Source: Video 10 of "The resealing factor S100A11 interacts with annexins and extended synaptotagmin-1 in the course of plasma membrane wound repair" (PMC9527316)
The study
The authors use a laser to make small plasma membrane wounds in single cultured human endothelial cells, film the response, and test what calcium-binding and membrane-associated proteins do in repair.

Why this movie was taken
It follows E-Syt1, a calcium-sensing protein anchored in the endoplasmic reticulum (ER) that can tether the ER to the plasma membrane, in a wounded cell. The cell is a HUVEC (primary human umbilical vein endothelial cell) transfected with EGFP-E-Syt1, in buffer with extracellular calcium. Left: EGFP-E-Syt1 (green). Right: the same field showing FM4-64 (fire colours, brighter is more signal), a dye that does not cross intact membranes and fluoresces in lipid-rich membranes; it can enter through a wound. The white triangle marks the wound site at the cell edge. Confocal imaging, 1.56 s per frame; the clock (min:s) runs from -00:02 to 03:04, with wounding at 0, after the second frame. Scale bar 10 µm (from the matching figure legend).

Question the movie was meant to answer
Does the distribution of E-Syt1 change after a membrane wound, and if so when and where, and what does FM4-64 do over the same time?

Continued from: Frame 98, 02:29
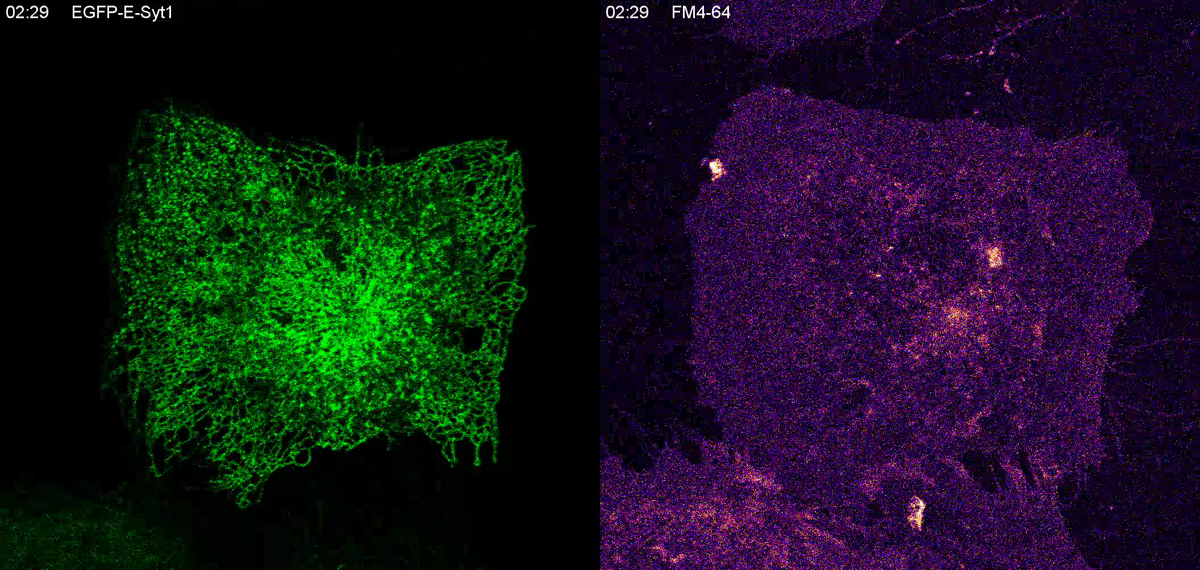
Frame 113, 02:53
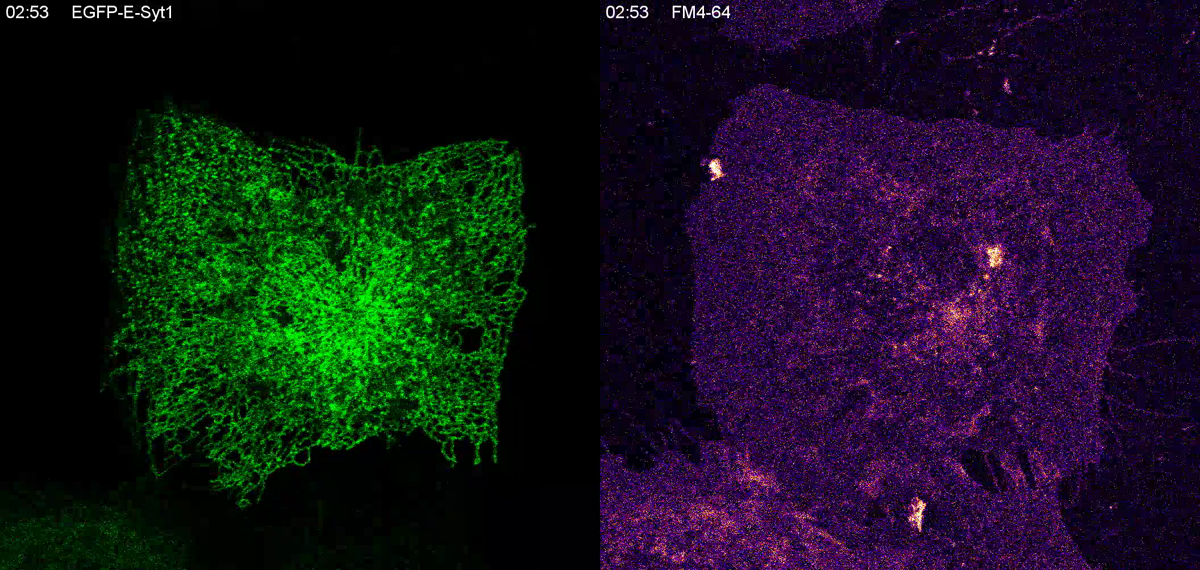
The cell holds its near steady state, with only slow remodelling. Its central E-Syt1-bearing ER gradually becomes a finer, more evenly connected mesh and its radial strands stand out less, as expected from ordinary tubule sliding and fusion or a slight focus change. In the wound-side corner, E-Syt1 stays mostly in small puncta with some short links, still without the far margin's open polygons. Nearly three minutes after wounding, recovery there remains incomplete, which again fits slow ER reconnection or persistent clustering better than lingering calcium.

The FM4-64 focus stays compact and bright and sends no dye inward, consistent with a sealed membrane and labelled membrane left at the repair site. E-Syt1 still does not gather there.

Dye-bearing puncta become clearer from about 02:40, and by 02:53 they form a curved string between the compact cluster and the star. They are probably endosomes lying around the nucleus, moving or coming into focus. Nothing links them to the wound, so they are not evidence of renewed dye entry.

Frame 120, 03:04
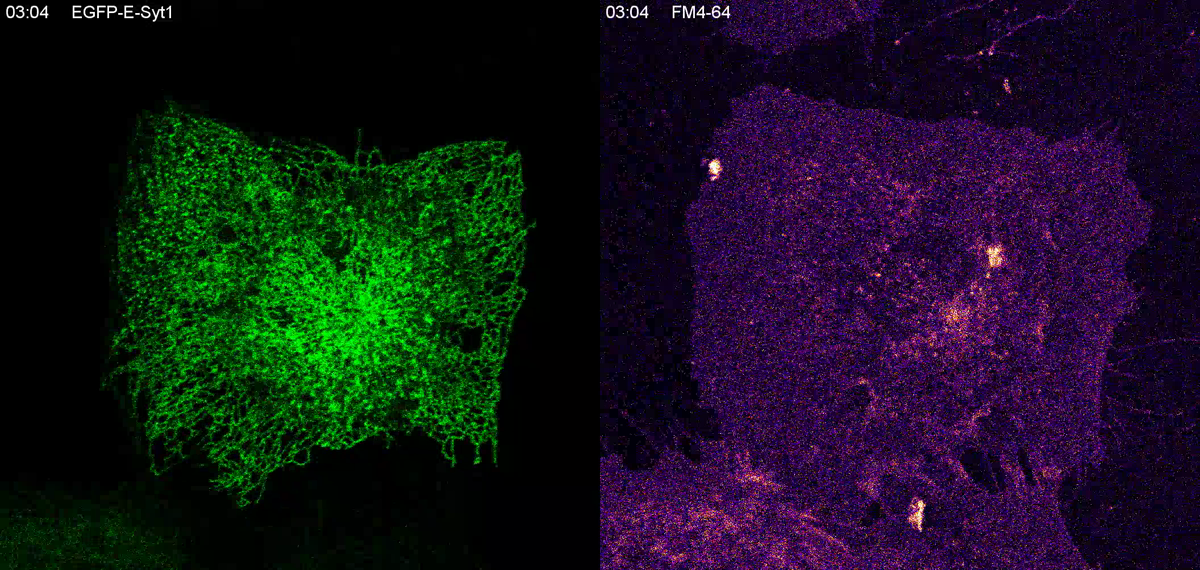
The cell ends the movie close to its 02:53 state. The far-margin polygons only shift slightly, the dense central E-Syt1-bearing ER looks a little less radial, and the wound-side corner keeps its puncta. Three minutes after injury, that corner alone has not regained tubules, and its E-Syt1 signal nearest the wound remains somewhat below the pre-wound level.

The FM4-64 wound focus stays compact, shrinking slightly, without renewed inward spread, and the haze behind it is no higher than before wounding, still consistent with sealing. The curved string of dye-bearing puncta, the star and the compact cluster beside the probable nucleus all persist, so the dye-bearing organelles are also near a steady state.

Overall, E-Syt1 answers the wound quickly, across most of the cell and largely reversibly, without visibly accumulating at the injury, while strong FM4-64 signal stays local. That pattern suits a global calcium signal better than local recruitment, but whether E-Syt1 clustered at plasma membrane contacts or the ER itself fragmented remains unresolved.

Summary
E-Syt1 sits in the ER membrane, and in other cells raised calcium drives it to bind the plasma membrane. Before wounding (-00:02, 00:00), E-Syt1 traced a continuous ER, dense in the centre and polygonal at the margins. By 00:01, FM4-64 flared at the breached edge, a weak dye haze reached about 20 µm inward, and E-Syt1 had broken into puncta across almost the whole cell while dimming by about a quarter near the wound. The puncta coarsened until about 00:10 to 00:15, in the centre and on the far side; the outermost margins kept tubules. Near the wound the haze peaked at about 00:06 and fell to its pre-wound level by about 02:06, consistent with sealing. From about 00:20 the puncta shrank and relinked; by 00:56 most of the network had returned, but the wound-side corner stayed punctate to 03:04. Incoming calcium probably triggered the switch, and its clearance after sealing probably allowed recovery. The movie measures neither calcium nor ER–plasma membrane contact.

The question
Yes: E-Syt1 redistributes, within about 1.5 s (00:00 to 00:01), across most of the cell. The change is strongest from about 00:07 to 00:15, then largely reverses by 00:56, except in the wound-side corner (02:06, 03:04). No E-Syt1 accumulation is visible at the injury. FM4-64 instead concentrates at the wound by 00:01, brightens by 00:04 and stays compact to 03:04, with only a weak, transient haze inward. In the study's film of a cell wounded without extracellular calcium, the haze keeps rising to the end; with calcium it rises and falls, as here. The movie answers when and where clearly for this cell, and a second E-Syt1-expressing HUVEC in the study shows a similar widespread, reversible response. It answers only partly what the change means: clustering at plasma membrane contacts and ER fragmentation look alike here, and sealing is inferred.

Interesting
1. Puncta become large in the centre and far side while the wound-side and outermost ER stays finer (00:04). Calcium, ER shape or ER density may differ by region. The pattern is clear, the cause uncertain. Test with a calcium indicator, an ER luminal marker and TIRF, comparing calcium-insensitive E-Syt1.

2. The wound-side corner remains punctate at 03:04 while the rest has recovered; in the study's second E-Syt1 cell, puncta also linger near the wound at 01:14. Local ER may be damaged, or E-Syt1 may stay clustered. I am fairly sure of the lag, not its cause. Test luminal continuity by FRAP and extend imaging with a calcium indicator.

3. The FM4-64 cluster present near the centre before wounding dims by roughly a third in display brightness by 00:20 and slowly brightens again, while a separate compact cluster, not distinct before wounding, appears beside the probable nucleus by 00:20 and is bright from 00:56 onward. Endosomes may have dispersed and regathered, or dye reached internal membrane; a change in cell height could contribute. Both changes are fairly certain, their link to wounding weak. Test with endosome and Golgi markers, unwounded controls and z-stacks.

